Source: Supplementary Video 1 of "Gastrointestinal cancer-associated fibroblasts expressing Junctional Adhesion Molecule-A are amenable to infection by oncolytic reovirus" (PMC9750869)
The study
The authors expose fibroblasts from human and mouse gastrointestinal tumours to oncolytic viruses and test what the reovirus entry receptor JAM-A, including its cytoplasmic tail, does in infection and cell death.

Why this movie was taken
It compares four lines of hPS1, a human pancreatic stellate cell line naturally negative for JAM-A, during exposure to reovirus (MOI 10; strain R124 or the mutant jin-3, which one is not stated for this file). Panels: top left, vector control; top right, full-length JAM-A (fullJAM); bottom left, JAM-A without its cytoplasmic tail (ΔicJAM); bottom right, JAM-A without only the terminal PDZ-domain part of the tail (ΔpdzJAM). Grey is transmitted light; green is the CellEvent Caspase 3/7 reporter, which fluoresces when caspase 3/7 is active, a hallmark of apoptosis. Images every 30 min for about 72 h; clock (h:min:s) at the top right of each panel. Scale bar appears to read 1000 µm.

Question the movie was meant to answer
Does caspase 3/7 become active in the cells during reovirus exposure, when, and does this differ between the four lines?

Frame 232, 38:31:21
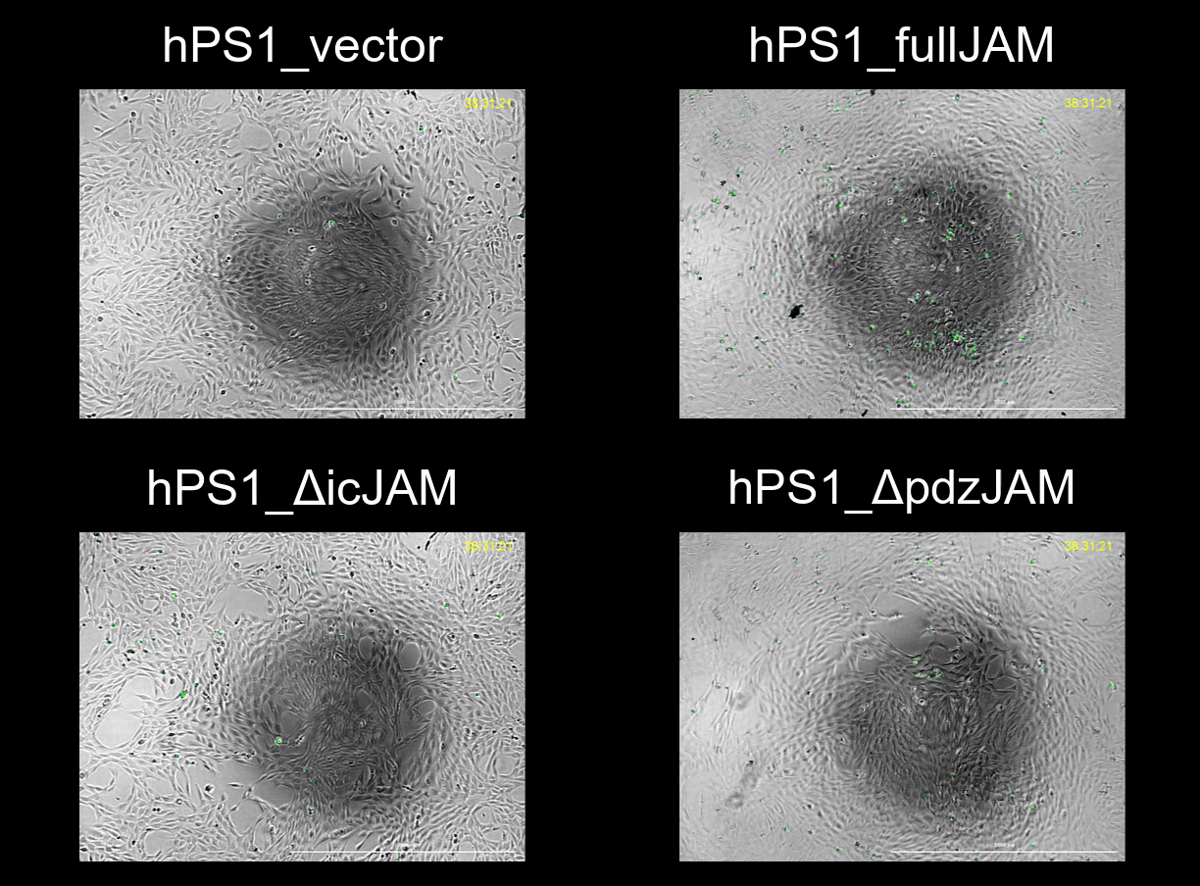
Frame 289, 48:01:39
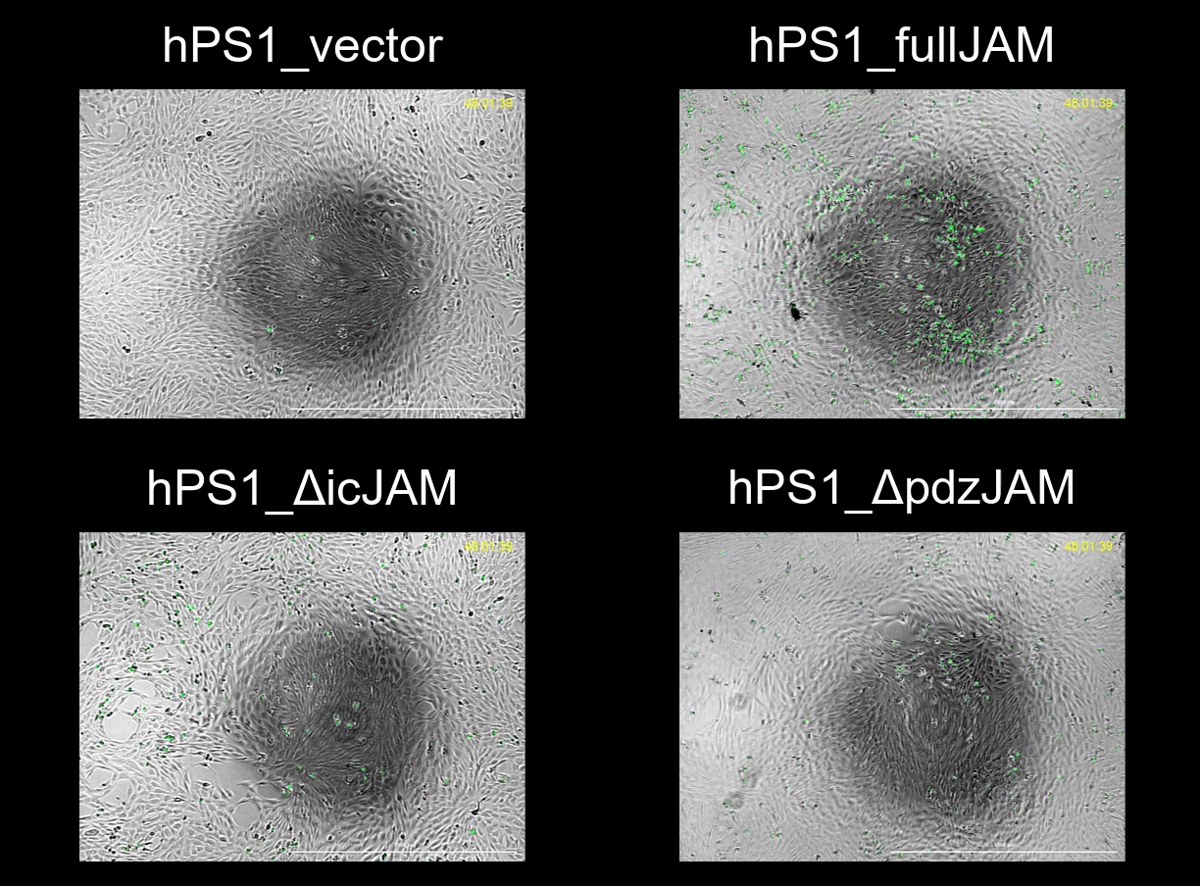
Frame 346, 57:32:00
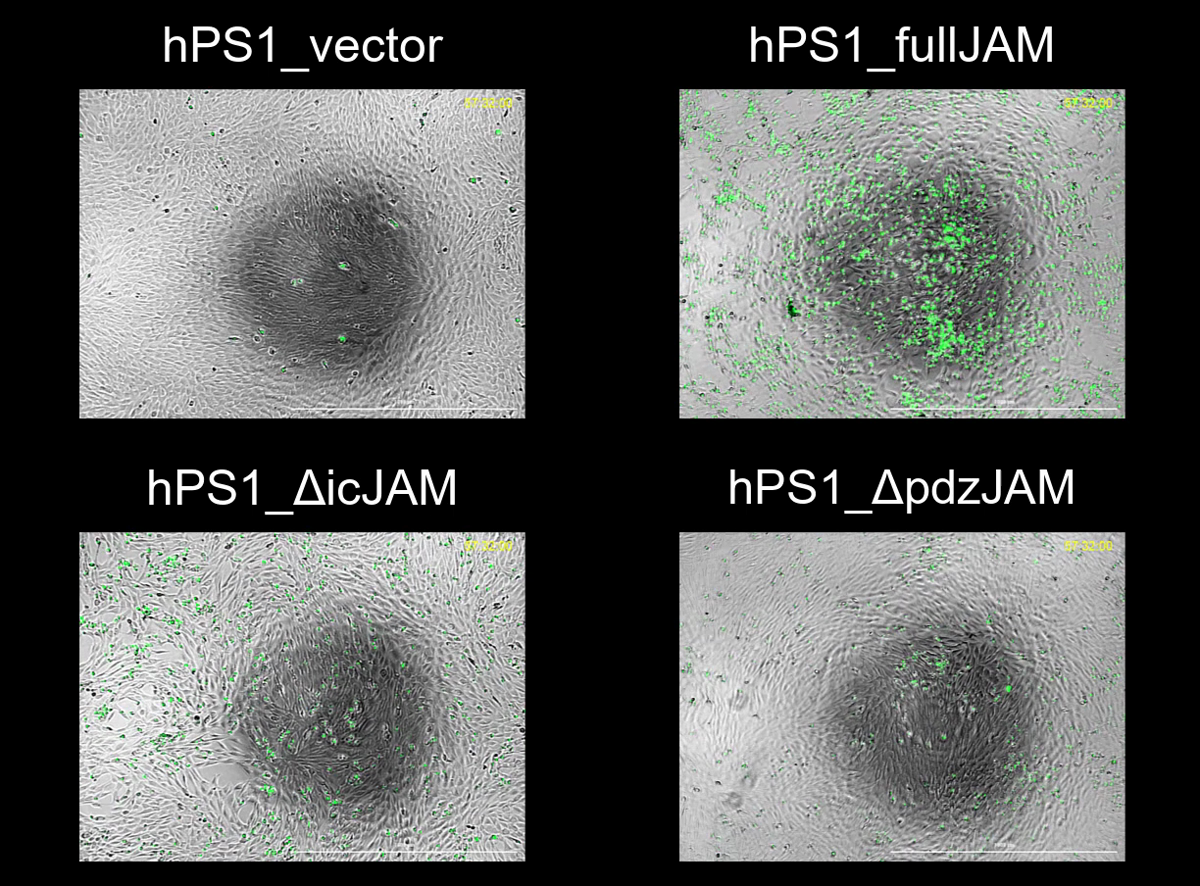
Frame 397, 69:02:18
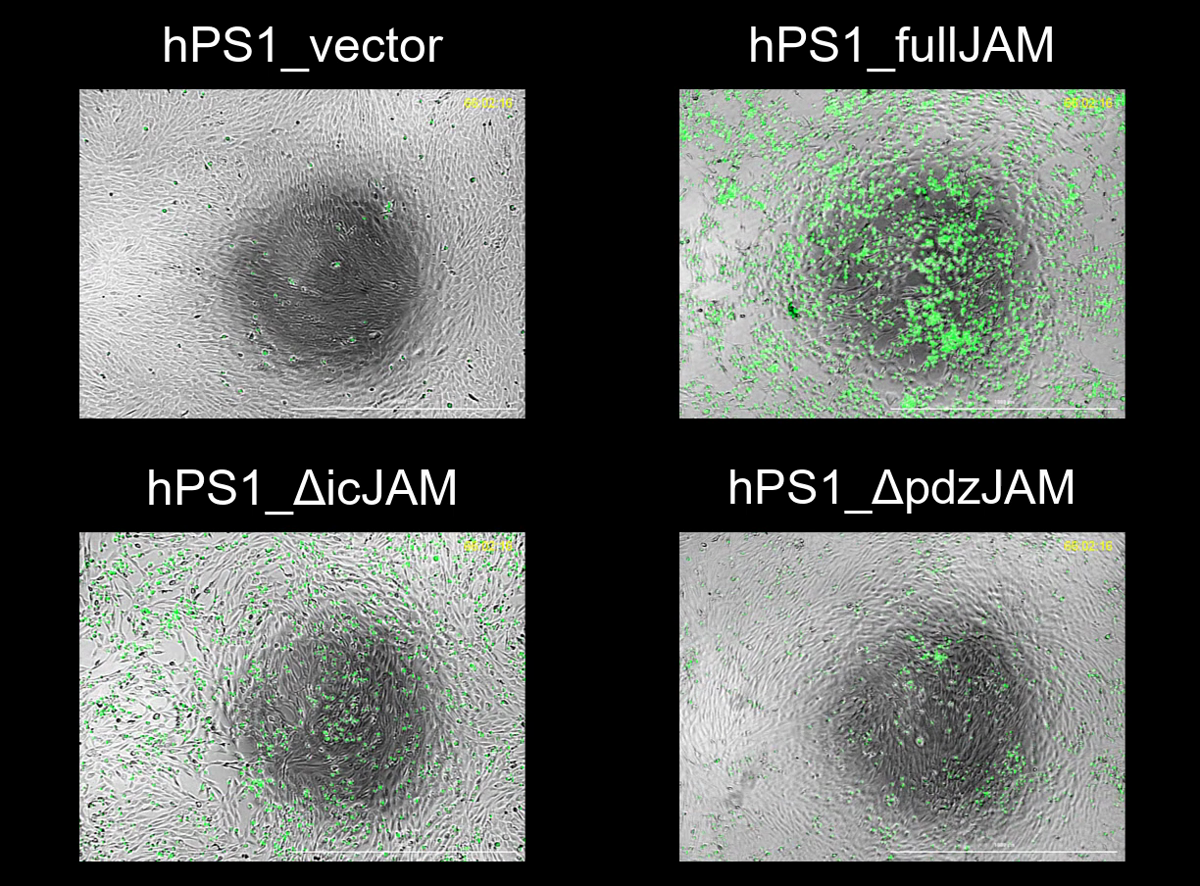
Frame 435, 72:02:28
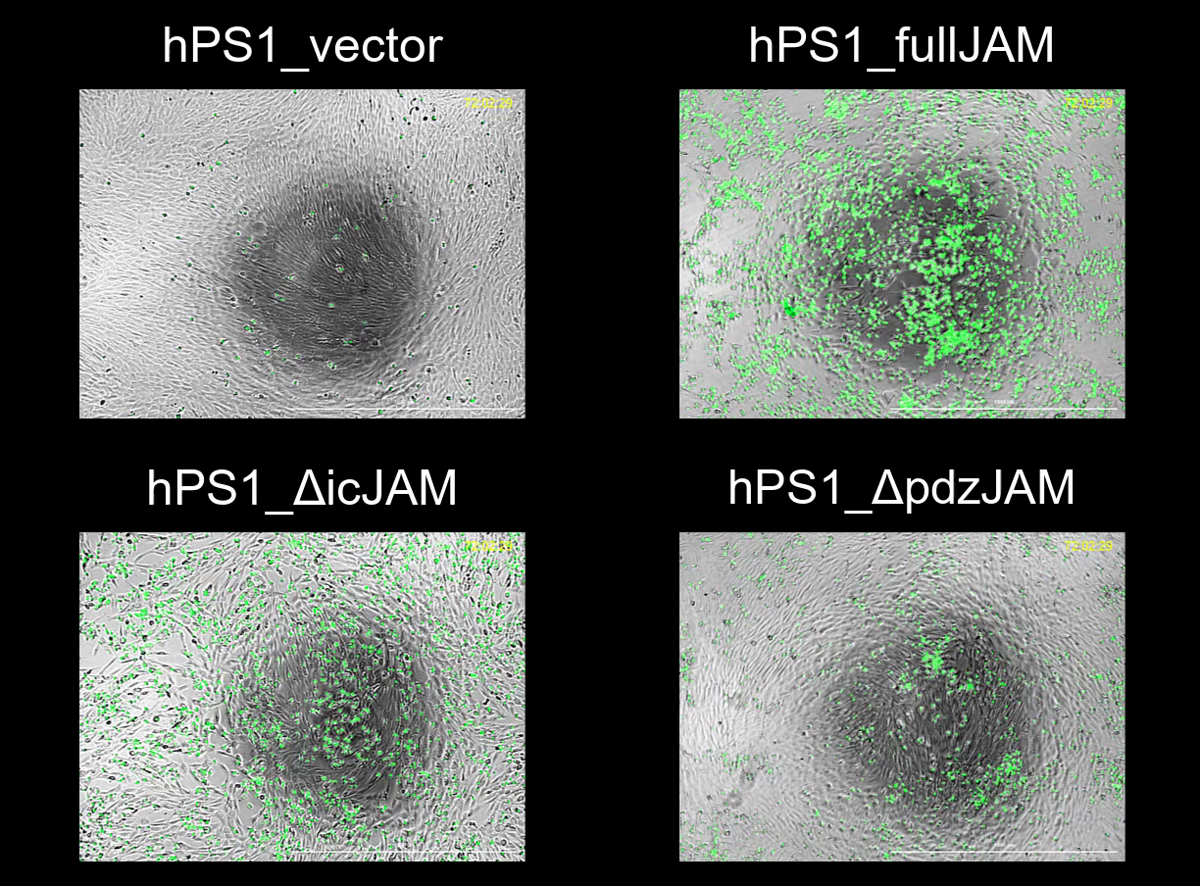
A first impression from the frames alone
The tailless receptor line outpaces the line missing only the PDZ-binding end. Frames and earlier counts: both lines rise together from about 32 to 40 h, then ΔicJAM steepens and reaches about twice the positives of ΔpdzJAM at 72 h. Death therefore does not follow how much tail is kept. Inference: the remaining tail without its PDZ end could restrain a later step such as virus release, spread or death signalling; the shared onset argues weakly against a simple difference in first entry. Receptor level, starting density and baseline health could explain it equally well.

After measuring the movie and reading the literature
Tailless-receptor cells show more late death signal
In one filmed well each, fibroblasts carrying the reovirus receptor JAM-A without its whole inner tail show two to five times more caspase-positive spots by 72 h than those missing only the tail's last few residues; the paper's own graph already plots this order without discussing it, and the cause is untested.

Reovirus enters through JAM-A, and the authors ask whether the receptor's inner tail also helps kill the cell. If death simply tracked the amount of tail kept, cells missing only the PDZ-binding end should die at least as much as cells missing the whole tail. In this movie, with one well per line, they die less. By 72 h the tailless line has about 940 caspase-positive spots and the PDZ-end-less line about 291, a ratio of 2.2 to 5.3 by threshold. The tailless line is ahead at 57 of 57 time points from 44 h.

What went against the reading comes next. No test of cause could be run: there are no independent pools, no tail rescue and no spread assay. The ΔicJAM panel is sharper. Blurring it to match leaves 745 against 291 spots, but shrinks the apparent delay of ΔpdzJAM from 10.5-14 h to 5.5-8 h, and to 3-6.5 h with slightly stronger blur. Blurring it far beyond the match reverses the order. The shared start near 36 h rests on about ten spots, and ΔpdzJAM is slightly ahead at 32-36 h. The paper's 48 h Caspase-Glo assay shows no difference, 2.7 against 2.8 fold, although by then the movie already separates the lines.

The source paper settles novelty. Fig. 6A (R124, MOI 1) matches the final frame by eye, and Fig. 6B plots the same order, roughly 7000 against 3000 RFU with a wide error bar for ΔicJAM, and weakly with jin-3. The text compares mutants only with full length and vector. R124 MOI 10 viability agrees, about 38% against 55%; MOI 1 and jin-3 viability barely differ.

The cause is open. Surface JAM-A is slightly higher in ΔpdzJAM, and σ3 at 48 h is close, with jin-3 reversed, so a receptor shortage is unlikely. That leaves room for the first reader's idea that the leftover tail restrains a later step. But each construct appears to be one transduced line with a JAM-A-low fraction. Line history is likelier (inference, about 60%) than a tail effect (about 25%).

A side note: full-length cells hold about twice the σ3 of either mutant (0.461), so infection level is not cleanly excluded as a reason for full length exceeding both mutants.

Verdict: order confirmed and already plotted; size of the delay uncertain; mechanism untested. Several independent pools per construct, sorted to equal JAM-A and followed for viral protein and caspase together, would decide it.

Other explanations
1. The retained tail without its PDZ-binding end restrains a later step (first reader). For: similar receptor and 48 h σ3, order mostly late. Against: no direct test; shared onset is threshold-dependent; 48 h Caspase-Glo equal. About 25%.
2. Focus, scaling or segmentation. Cannot explain the order (57/57 counts after focus matching; plate RFU agree) but does inflate ratio and lag. About 5% for the order.
3. Less surface receptor in ΔpdzJAM. Against: its positive peak is slightly higher (about 3x10^4 vs 2x10^4); the flow sample may not be the filmed passage. About 5%.
4. Less virus protein in ΔpdzJAM. R124 σ3/vinculin 0.203 vs 0.173; jin-3 0.134 vs 0.146, reversed; one blot. A small infection or spread difference is not excluded. About 5%.
5. Density: early texture cover 0.62 vs 0.55 at 1 h, confounded by focus; within the line-level share.
6. Well variation: Fig. 6B keeps the order but with a wide ΔicJAM error bar and no marked ic-vs-pdz test.

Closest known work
PMC9750869 (source, opened): same lines and apparently same wells; Fig. 6B already plots the order. Left as new: only the description as a delay, which is uncertain in size.
PMC8041799 (opened, passages): says the JAM-A tail is dispensable for reovirus entry; the passages do not compare tail mutants for death.
PMC12617759 (opened, passages): same cell line hPS1, ZEB1 controls JAM-A level; no tail mutants in passages read.
PMC3480499 (opened, passages): jin mutants; no tail comparison in passages read.
Danthi et al., JAM-A tail mutants in CHO cells: not opened, known only through the source's Discussion, which says JAM-A-mediated apoptosis was not observed there.

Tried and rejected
Focus as sole cause: rejected for the order by matched blur (57/57 counts), but it cuts the apparent lag from 10.5-14 h to 3-8 h and weakens area. My first wording, that similar growth rates argue against 'ΔicJAM steepens', was too strong: it does steepen first at 40-50 h. Receptor shortage in ΔpdzJAM: not supported. One local hot-spot: rejected, 24/24 tiles. Clock: ΔicJAM reads 71:02 until frame 432 and 72:02 at 433-435, too small to matter. Frame-1 green haze excluded. Seven searches found no ic-vs-pdz comparison elsewhere; older virology journals are thinly covered.

